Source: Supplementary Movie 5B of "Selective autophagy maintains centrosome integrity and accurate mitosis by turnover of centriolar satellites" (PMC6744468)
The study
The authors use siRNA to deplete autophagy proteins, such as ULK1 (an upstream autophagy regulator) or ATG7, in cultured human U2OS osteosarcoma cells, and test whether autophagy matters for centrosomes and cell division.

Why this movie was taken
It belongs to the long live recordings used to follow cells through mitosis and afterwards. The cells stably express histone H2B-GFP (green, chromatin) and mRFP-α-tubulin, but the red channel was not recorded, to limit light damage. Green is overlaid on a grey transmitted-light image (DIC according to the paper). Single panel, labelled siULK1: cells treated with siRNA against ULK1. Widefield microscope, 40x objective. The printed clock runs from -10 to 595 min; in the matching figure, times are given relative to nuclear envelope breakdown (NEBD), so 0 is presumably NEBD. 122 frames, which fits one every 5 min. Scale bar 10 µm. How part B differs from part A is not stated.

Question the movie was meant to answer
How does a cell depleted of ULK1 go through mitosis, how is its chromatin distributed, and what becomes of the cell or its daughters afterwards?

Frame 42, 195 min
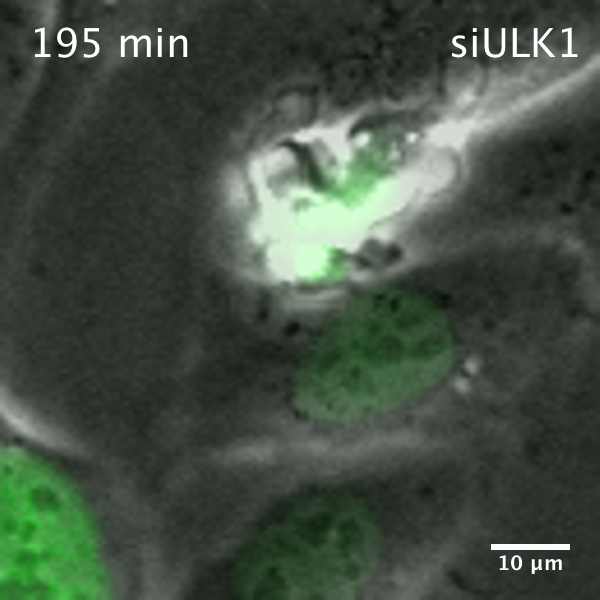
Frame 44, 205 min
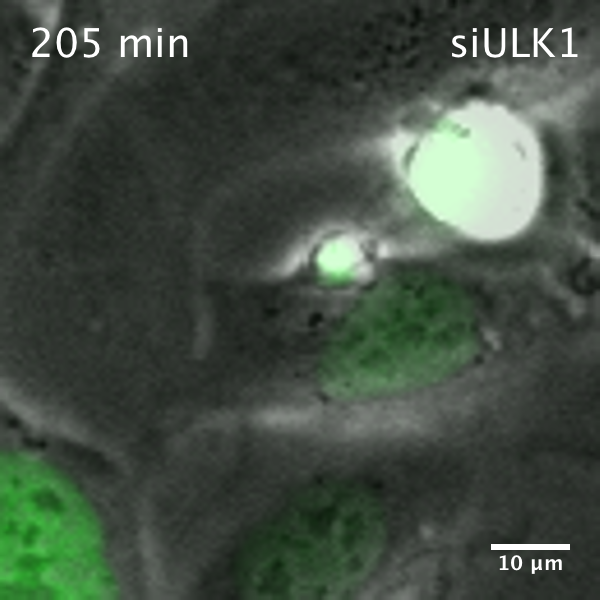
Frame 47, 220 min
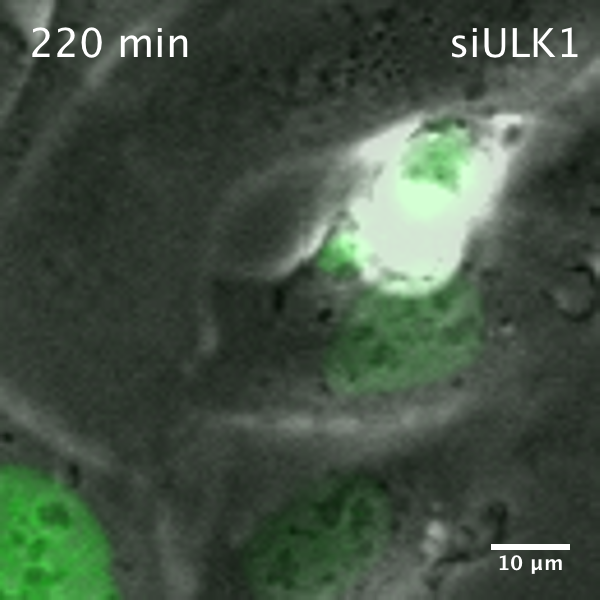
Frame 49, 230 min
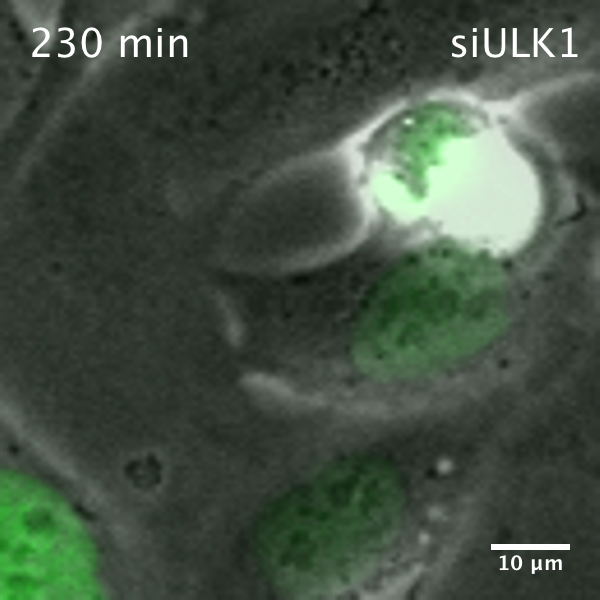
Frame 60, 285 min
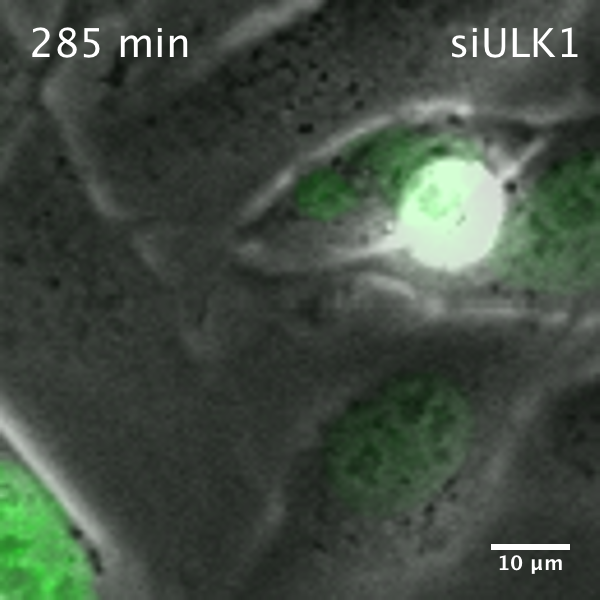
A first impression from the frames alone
The small body separates by about 20 µm, then returns and seems to join the cell with the oval nucleus. Seen: at 205 min the small body lies about 20 µm from the large one with no H2B strand between them. The large body moves back by 210–220 min, the two signals abut by 230 min, and by 265–285 min the small nucleus sits within a flat outline that also holds a larger one. A completed division would rarely reverse, so a thin cytoplasmic bridge may have persisted and contracted, turning three furrowed parts into two cells. Re-fusion, engulfment and overlap remain possible.

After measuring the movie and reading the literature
A split-off daughter fragment pulled back in
In one ULK1-depleted cell dividing three ways, a small chromatin-bearing piece sat about 19 micrometres from the rest for about 10-15 minutes, with visible material still spanning the gap, and then came back to lie as a small extra nucleus beside a larger one.

This is one event in one cell, and the decisive tests (membrane, midbody, cytoplasmic exchange) cannot be run on these data.

A ULK1-depleted cell enters an abnormal, three-lobed division at 185 min. The lobes do not simply pinch apart: at 195-200 min they collapse into one blebbing mass, and at 205 min a small chromatin-bearing body lies apart from a large rounded one. The first reader's observation holds. In Movie 5A, the same cell in GFP alone, the centres are 18.6 µm apart at 205 min, 19.6 at 215, 14.9 at 220 and 8.9 at 225. The H2B-free gap is 6-9 µm from 205 to 215 min. So the return takes place mainly between 215 and 225 min, and in the image it is chiefly the small body that moves. By 265 min it is a small round nucleus in a flat outline with a larger one, still intact at 595 min. Its summed H2B is lower after the return, so its identity rests on following it by eye.

The proposed persisting bridge gains some support from the grey channel. DIC-bright material spans the gap, never dimmer than 130 and 126 along its best path at 210 and 215 min, against about 40-50 for the surroundings. But it is weaker at 205 min, and a retraction fibre elsewhere is as bright, so it need not be open cytoplasm. With the quick return, uncut continuity remains more likely than separation and re-fusion. A simpler wording may be that one lobe was stretched away and never became a daughter.

That three parts became two cells is less secure. Late frames show two lobes with a waist, the small nucleus on the side of the oval one, and no clear boundary across the waist. One trinucleate cell is not excluded.

There is no independent repeat: the control and ATG7 cells do not rejoin, but neither was seen to divide in three. Nothing here ties the event to ULK1.

The paper shows this cell in Fig. 2a but goes from 185 to 315 min, missing the event; Fig. 2b has a category of segregation errors with cytokinesis defects, and the text mentions delayed cytokinesis. The kind of event is known: PMC4891019 describes three products fusing to give two after chrysotile, and PMC6721694 describes bridges in failed cytokinesis after heat stress. What is left is a timed and measured example, useful as a warning when daughters are counted at anaphase.

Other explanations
1. True separation, then fusion of plasma membranes (about 0.08). For: H2B fully parted; the gap material could be only a retraction fibre. Against: return within 10-20 min.

2. Engulfment of a detached fragment (about 0.05). Against: for over 5 h the nucleus stays round and evenly labelled, without condensing or fading.

3. Overlap or close apposition of a still separate small cell (about 0.15). For: widefield, saturated DIC, no membrane marker. Against: a flat common outline for hours.

4. Splice or drift artefact (about 0.02). Against: 5A and 5B agree and the body is followed through the return.

Variant inside the best explanation, not a separate rival: the small part was a bleb-like chromatin-bearing lobe left on the substrate while the main body swung away, never a daughter. For: violent blebbing at 185-200 min and a vesicle-like start at 190 min.

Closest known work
Nearest: PMC4891019 (opened by passages). Chrysotile-treated RPE-1 and LC-HK2 cells. It states division 'in three cells followed by cell fusion generating two daughter cells' (its Fig. 3F), and that some daughters whose bridge seemed resolved approached again and fused. Same: three products becoming two in live imaging. Differs: cause, cell lines; its regressions in general came after 4-16 h in cytokinesis. Left as new: only the ULK1-depleted U2OS setting, the measured distances and the quick return, in one cell.

PMC6721694 (opened by passages): heat-stressed cancer cells; visible bridges in cytokinesis failure, and cites earlier work in which bridges retract separated HeLa cells into a binucleate cell. Differs: bridges between the daughters of first divisions after heat.

PMC13325660 (opened by passages): polyploidy from cytokinesis failure during or after spontaneous tripolar mitosis. Differs: no separation and return in the passages read.

PMC3071733 and PMC2289843: openings only.

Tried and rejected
Green-minus-red segmentation of 5B gave unreliable partners after 245 min because green saturates; replaced by 5A. Border phase correlation for drift was noisy and not used. Conservation of H2B in the small body was tried: later values are lower and threshold dependent, so it is not used as support. A late H2B strand between small and oval nuclei was sought: the merge threshold varies from 4 to 30 and does not separate a strand from blur or contact with the curved nucleus, so no claim is made. The direction scan runs into the printed label in upper sectors, which were ignored.

